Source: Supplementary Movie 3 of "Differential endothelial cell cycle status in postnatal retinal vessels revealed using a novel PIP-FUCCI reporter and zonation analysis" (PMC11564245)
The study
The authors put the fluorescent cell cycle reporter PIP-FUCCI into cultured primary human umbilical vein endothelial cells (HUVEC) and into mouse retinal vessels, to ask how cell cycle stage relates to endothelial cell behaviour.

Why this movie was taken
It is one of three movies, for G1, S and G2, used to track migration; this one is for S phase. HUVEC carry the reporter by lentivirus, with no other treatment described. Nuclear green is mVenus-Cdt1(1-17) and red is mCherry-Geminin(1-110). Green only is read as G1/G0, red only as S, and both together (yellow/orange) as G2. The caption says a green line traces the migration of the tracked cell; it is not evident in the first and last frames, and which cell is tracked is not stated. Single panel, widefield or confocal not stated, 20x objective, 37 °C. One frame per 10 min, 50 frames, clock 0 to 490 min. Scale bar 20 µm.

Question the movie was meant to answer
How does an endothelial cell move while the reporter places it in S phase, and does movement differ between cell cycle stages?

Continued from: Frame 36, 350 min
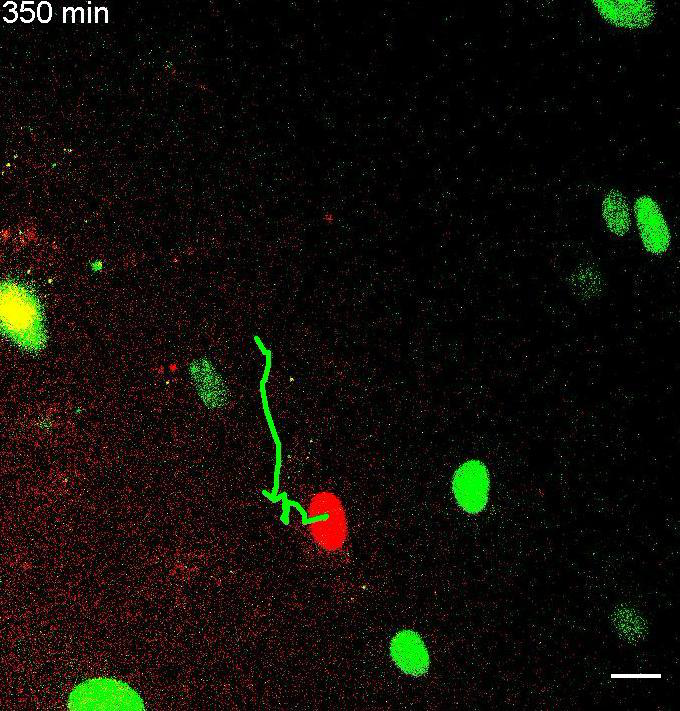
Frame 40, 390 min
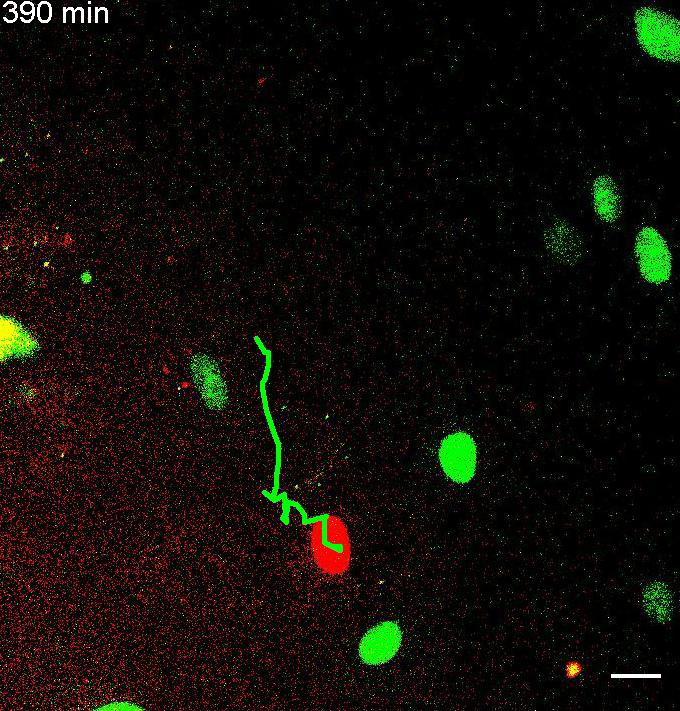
The tracked cell takes one quick step and then settles again, still in S phase more than six hours after entry. Geminin stays high and Cdt1 undetectable, so there is no sign of G2. Its nucleus advances about 9 µm by 360 min, edges sideways by 370 min, then makes no further clear progress. The nucleus tilts during this step and swings back upright by 390 min, probably as cytoskeletal forces on it shift; this rotation may account for some of the final small displacement.

Pausing is not peculiar to S phase: the nearest G1/G0 nucleus barely moves until 370 min, then gains about 4 and 8–9 µm in successive steps. The lower G1/G0 nucleus moves about 12 µm while its long axis swings round.

The left-edge G2 cell backs out after 370 min, still double-positive. The presumed daughters reach about 150 µm apart. The lower one's mVenus appears somewhat stronger, perhaps Cdt1 accumulating in G1 or a focus change.

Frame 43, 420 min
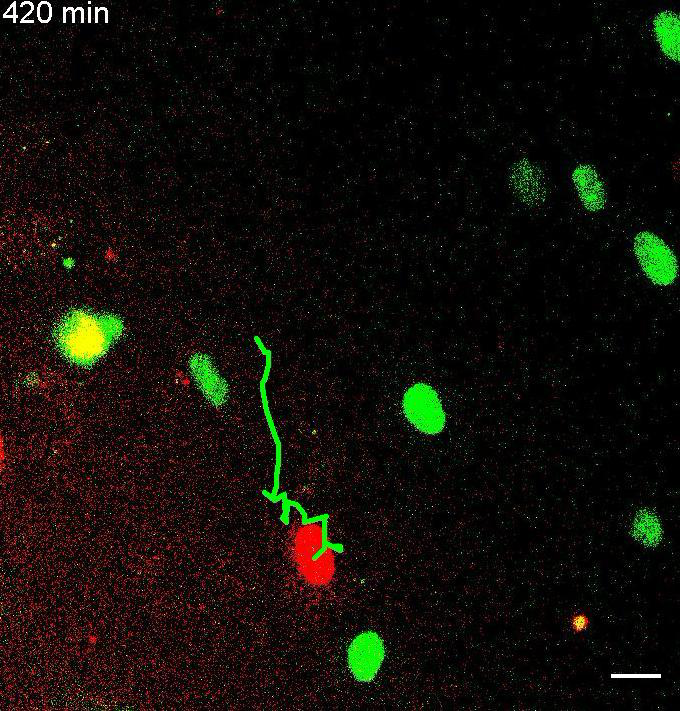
The tracked cell is doubling back slowly while still in S phase, nearly seven hours after entry. Its nucleus moves about 8 µm in 30 min, roughly 3 µm per step, undoing much of its recent sideways gain, and tilts as it goes. Geminin stays high and Cdt1 undetectable, so CRL4-Cdt2 is probably still active and no front has become dominant.

Its nearest G1/G0 neighbour makes a real run, about 10 µm in each of two steps, then slows to 4 µm. The presumed daughters stop separating, at about 147 µm, because both now crawl about 28–30 µm in a similar direction. Other nuclei stay put or move oppositely, excluding field drift.

The double-positive cell re-enters at the left edge, jumping roughly 30 µm after 410 min. It is now compact and blurred, with an mVenus-only lobe. My earlier reading of steady G2 crawling is less secure: it may be rounding for mitosis, loosely attached or dying, or overlapping another cell.

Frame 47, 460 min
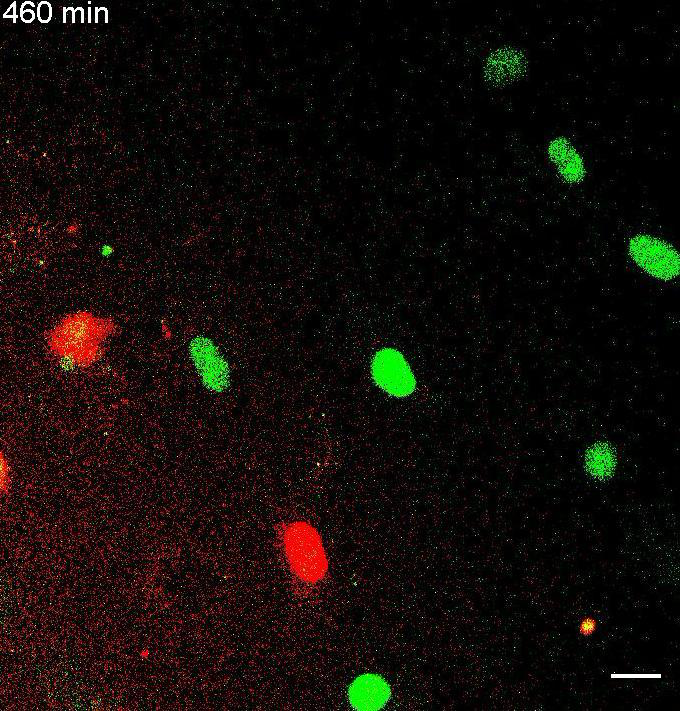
The tracked cell is reaching the end of its clean S-phase signal about seven and a half hours after entry. Geminin stays high and Cdt1 is undetectable to 450 min, where the migration line stops; at 460 min the first sparse mVenus specks show in its nucleus, too few yet to call G2. The nucleus edges about 3 µm by 430 min, hardly moves until 450 min, then shifts about 5 µm back, netting roughly 4 µm. It probably still lacks a stable front. Its nearest G1/G0 neighbour advances steadily, about 4–6 µm per step.

The presumed daughters separate again, from about 147 to 167 µm by 450 min, because the upper one outruns the lower in a similar direction: its steps reach about 16–18 µm and then slow to 6 µm, while the lower one's stay at 7–10 µm. Both remain mVenus-positive, as expected in G1.

The left-edge body abruptly loses most mVenus by 430 min while shifting about 18 µm, but keeps most of its Geminin, which dims at its centre, spreads into a larger ragged patch and then brightens there. Normal mitotic exit does the opposite, destroying Geminin and sparing Cdt1, so completed mitosis looks unlikely. A dying or damaged cell, or a loose body drifting off another cell, fits better.

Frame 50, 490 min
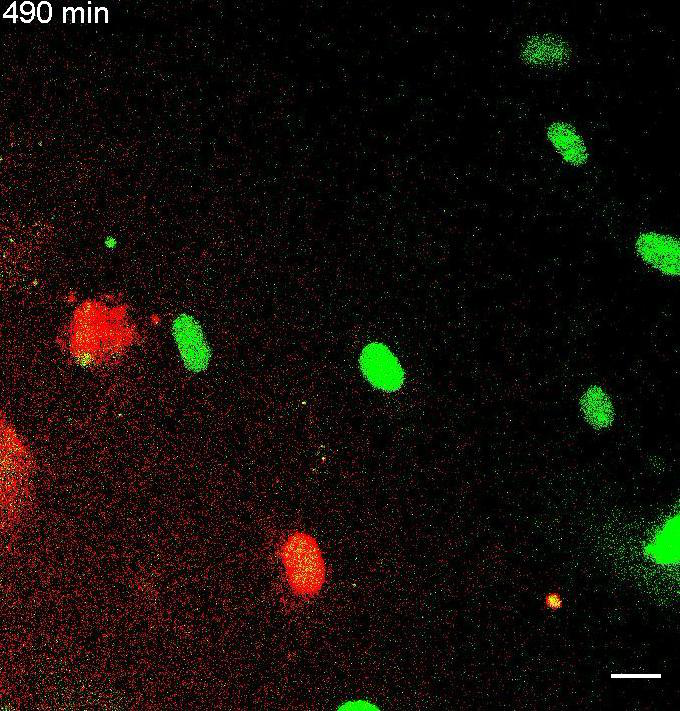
The tracked cell is probably leaving S phase as the movie ends, nearly eight hours after entry. mVenus-Cdt1 specks become denser within its Geminin-positive nucleus at each time point and are clear by 490 min. CRL4-Cdt2 probably loses its target as forks finish and PCNA leaves the DNA. The ragged Geminin patch gains no similar mVenus, so raised detection alone is unlikely, but the rise is early. The nucleus barely moves until 480 min, then shifts about 4–5 µm, so nearing G2 brings no evident run.

A second Geminin-positive nucleus with mVenus specks crawls in from the left, probably in late S or early G2. The presumed daughters draw closer, to about 145 µm: the lower advances 7–8 µm per step while the upper veers sideways. Other G1/G0 nuclei move about 5–11 µm, and a very bright one enters on the right. Overall, the tracked cell spent S phase first in a slow, nearly straight advance and then in short, turning steps, averaging about 3.6 µm per 10 min against about 3.9 for its nearest G1/G0 neighbour. One cell cannot establish a stage effect when speeds within a stage vary this widely.

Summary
PIP-FUCCI reports two destruction systems in these endothelial cells. CRL4-Cdt2 removes mVenus-Cdt1 at active replication forks, and APC/C-Cdh1 removes mCherry-Geminin in G1. Nuclear position stands in for crawling, which other work attributes to actin protrusion, adhesion turnover and contraction.

The tracked cell lost Cdt1 between 0 and 10 min, then accumulated Geminin, marking S entry; such abrupt loss, in under 30 min, is reported for this reporter (PMC11219882). It moved about 55 µm net along a fairly straight path by 170 min. It then paused, turned and doubled back, netting only about 33 µm more by 490 min. Cdt1 specks appeared at 460 min and thickened to 490 min, so S phase lasted about seven and a half hours.

A large neighbour regained Cdt1 from about 30 min and ran about 15–20 µm per 10 min in G2 at 130–180 min, before leaving. Two other Geminin-positive nuclei gained a little Cdt1 and then dispersed at about 40 and 220 min, each followed by a faint Cdt1-positive pair without Geminin, probably early G1 daughters. A double-positive body at the left edge lost Cdt1 but kept Geminin after 420 min and became ragged, possibly dying.

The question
The movie partly answers it. The tracked cell crawls throughout S phase, but unevenly: nearly straight until about 170 min (frames at 90 and 170 min), then short steps with reversals (350 min), with Cdt1 returning only from 460 min. Thus S phase neither stops migration nor fixes its speed or direction.

The movie does not establish a difference between stages. The tracked cell averaged about 3.6 µm per 10 min in S phase and its nearest G1/G0 neighbour about 3.9. The large G2 cell ran fastest, but the G2 cell in the companion movie moved only about 2–6 µm per 10 min before mitosis, so its run is not simply a G2 property. One tracked S-phase cell, few G2 cells, uncertain stage calls and invisible cell contacts prevent a fair comparison, which needs many tracks per stage.

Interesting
First, the tracked cell lost directional persistence within S phase: net displacement fell from about nine tenths of the path before 170 min to about four tenths after. The reporter shows no stage change at that point, so a local cause such as contact or unstable adhesion is likely. The slowdown is clear, its cause a guess. Imaging actin, adhesions and junctions alongside PCNA foci would separate local contacts from S-phase progress.

Second, two cells that look like S phase by colour apparently divided. Their mVenus rose for about 30–60 min before the nucleus dispersed, but too weakly to look double-positive, while the tracked S-phase nucleus stayed at background. Weak mVenus may therefore make G2 look like S phase, biasing stage-specific speeds. I am fairly sure of the rise. PCNA foci or an EdU pulse, and staging by the rise and not by a fixed threshold, would test this.

Third, the second presumed daughter pair dispersed widely, about 90 µm apart at 300 min and 167 µm at 450 min. Early G1 cells may crawl apart by repulsion or inherited opposite polarity. Separation of the two nuclei is clear, their kinship only probable. Membrane labelling through mitosis would prove lineage, and comparison with unrelated pairs would test dispersal.

